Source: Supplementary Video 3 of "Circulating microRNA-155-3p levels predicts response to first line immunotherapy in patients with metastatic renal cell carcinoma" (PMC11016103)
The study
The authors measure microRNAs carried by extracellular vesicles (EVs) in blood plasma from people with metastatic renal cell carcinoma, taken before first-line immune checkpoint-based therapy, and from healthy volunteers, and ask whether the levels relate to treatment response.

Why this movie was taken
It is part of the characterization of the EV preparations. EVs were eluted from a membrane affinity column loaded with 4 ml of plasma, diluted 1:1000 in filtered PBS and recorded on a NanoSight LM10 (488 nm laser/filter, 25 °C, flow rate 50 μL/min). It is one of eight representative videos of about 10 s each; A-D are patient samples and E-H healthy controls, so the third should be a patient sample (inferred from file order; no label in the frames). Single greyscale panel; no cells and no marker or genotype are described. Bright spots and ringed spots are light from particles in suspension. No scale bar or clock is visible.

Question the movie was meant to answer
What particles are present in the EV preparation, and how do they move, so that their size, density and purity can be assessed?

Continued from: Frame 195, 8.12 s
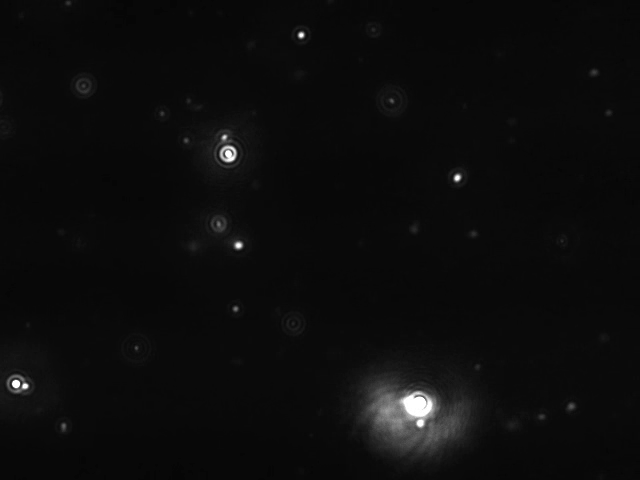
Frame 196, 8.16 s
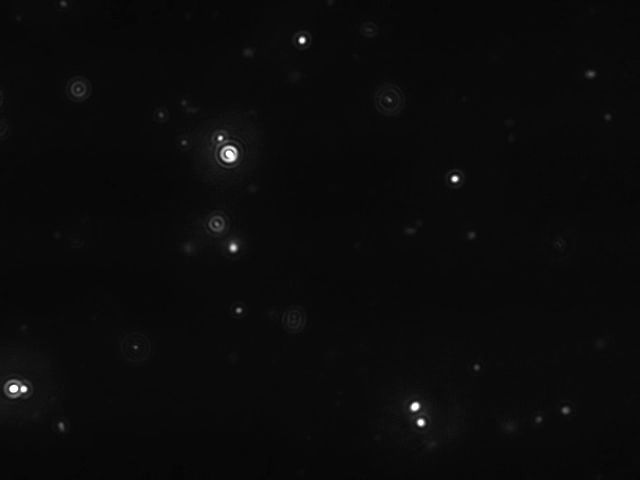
The large body at lower right has probably turned its strongly scattering face away: within about 0.04 s its saturated core and broad halo collapse to a compact spot, little brighter than its companion. The spot stays sharp and on course and the companion keeps its brightness, so break-up, exit from the light sheet or a general loss of illumination is unlikely. A flat or elongated particle can throw light into a narrow beam, so a small rotation would suffice. A faint particle now shows just below the pair, where the halo had lain, as expected if glare was masking weak scatterers.

Brownian steps continue: a ringed particle at mid-field rises against the general descent, and the brilliant upper particle's companion shifts left while its partner barely moves. The close pair at lower left travels together, though one step cannot show binding.

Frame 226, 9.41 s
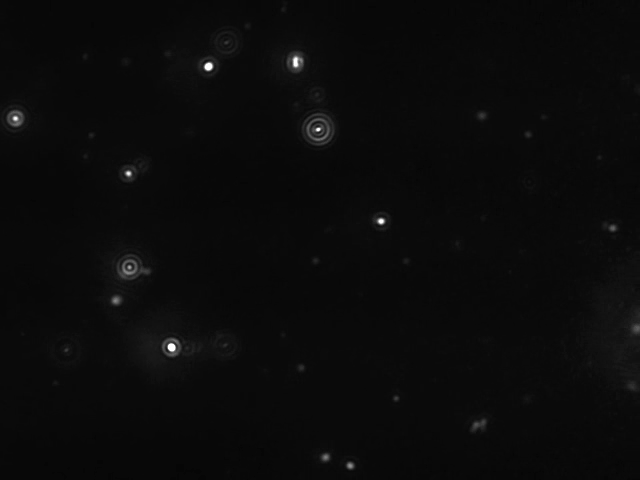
The large body at lower right keeps tumbling: it flares around 8.37, 8.62, 8.70, 8.87, 9.04 and 9.16 s and drops to an ordinary or faint spot in between, so its collapse at 8.16 s was one of many reversals. Its gap to the companion roughly doubles by 8.79 s, then shrinks as the pair swings toward level, which argues against rigid attachment. By contrast, the dimming elongated body shows its two lobes at the usual spacing at 8.41 and 8.54 s, as a bound doublet should. Upstream, two fainter particles converge until they look like one multilobed cluster at 9.41 s; contact or a small aggregate is possible, but so is overlap in projection.

The formerly brilliant upper particle loses most of its glare while its dim companion passes from upper left to upper right, as independent Brownian motion would allow. Below, another particle brightens to saturation over about half a second, so slow reorientation or movement through depth again uncouples brightness from size. A faint particle near the top brightens and resolves into two stacked lobes, probably another doublet or irregular clump. The close lower-left pair leaves with the flow, its binding unresolved, while a diffuse glow enters from the right.

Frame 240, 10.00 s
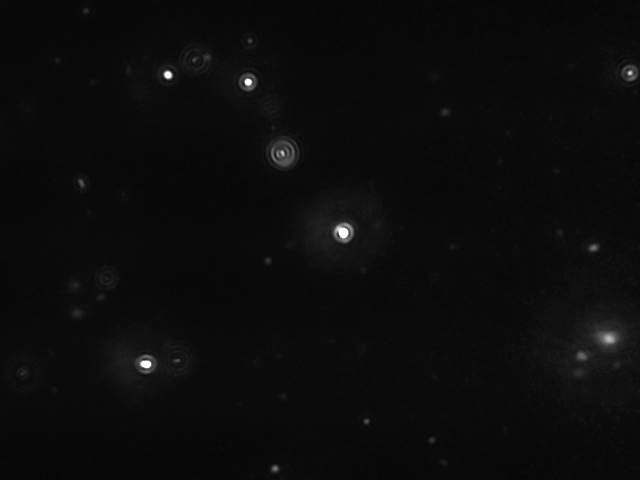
The elongated body followed since it entered at upper right, now at mid-field, is still rotating in full view. It flares within about 0.09 s, then its long axis swings from upright-oblique at 9.71 s through nearly level at 9.75 s to the opposite slant by 9.87 s. Its two lobes have stayed together for more than four seconds, so it is probably a bound doublet or small clump rather than neighbours overlapping. The stacked doublet near the top likewise turns from upright to nearly level at 9.54 s and back, shrinking at times to one compact spot. The ringed particle beneath it alternates between single and split cores, so it may also be irregular.

The cluster at lower right comes apart into two spots from about 9.83 s, favouring overlap or loose contact over a stable aggregate. The glow at the right edge proves to be a large scatterer entering. Two fainter spots beside it converge steadily to about a third of their gap, so they are not rigidly joined to each other. The preparation therefore looks heterogeneous, but scatter cannot distinguish clumped vesicles from protein or column debris.

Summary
Plasma extracellular vesicles are membrane-bound carriers that protect microRNAs. Here they probably drift in dilute saline with other material retained by the affinity column. Flow carries the particles left and slightly down, while water molecules give each its own Brownian steps; by 3.39 s, one faint particle briefly moves against the flow.

A large aggregate travels as one body, with its parts holding their spacing while its glare swings as if it were turning (0–4.8 s). It jitters only about a quarter as much per frame as typical particles, as a far larger body should, and leaves by 6.07 s. Other strong scatterers appear at lower right by 3.85 s, flare repeatedly there from 7.74 to 9.16 s, and enter from the right by 10.00 s. One particle, carried from mid-field to the left side, blinks on one course from 0 s to about 7 s, probably tumbling. Most close neighbours wander apart, but one two-lobed body entering about 5.2 s stays together to the end. I saw no clear fusion or break-up; changing counts mainly reflect transit, focus and orientation.

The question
The movie answers the question partly. It shows a sparse, heterogeneous suspension in which most particles are separate and move by flow plus diffusion (0.00, 2.64, 6.07 and 10.00 s). This suits individual tracking, but the shared drift must be subtracted. Size cannot be read here without a scale and fitted tracks. Brightness is a poor substitute: single particles change greatly, and fainter particles do not take clearly larger steps. Density is only approximate: about thirty particles are visible per frame, and glare hides weak scatterers. Purity is unresolved. Large aggregates are present (0.00–4.81 and 3.85 s), but scatter cannot distinguish vesicles from lipoproteins, protein or column debris, nor reveal microRNA. A similar fringed aggregate also crosses a healthy-control video of the same set (Video 6), so it is not a sign of cancer by itself; single videos cannot compare the groups.

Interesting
First, several particles flicker, often within 0.04–0.1 s, while the field as a whole stays steady, so the laser is not the cause. Single small vesicles should rotate within milliseconds, so these are probably larger irregular bodies. The two-lobed one keeps its lobes within about their own width from 5.56 to 9.87 s, and I am fairly confident it is bound, less so of its size. In plasma eluates from a similar membrane-affinity kit, microscopy found non-spherical particles above 200 nm that looked like protein aggregates [PMC5761138]. Cryo-electron microscopy and polarized scattering could test whether these are the same.

Second, the rigid aggregate could be clumped vesicles, protein, fibrin or platelet fragments, or column debris. I am confident it is one body, but not of its composition; in that earlier study the irregular particles were absent from the kit's elution buffer [PMC5761138], which argues for a plasma origin but does not settle it here. Blank-column eluates, detergent treatment, membrane dye and CD63, CD41, apolipoprotein or fibrin labelling would help. If it carries RNA, it could affect microRNA measurements; RNase with and without detergent or protease would test protection.

Third, the upper-right pair stays close for seconds while its gap varies (about 1.76–4.81 s). A loose tether, such as a protein corona, is possible, but free diffusion with steps like these would often keep two particles this close for that long, so none is needed. Three-dimensional tracking at higher dilution could decide.

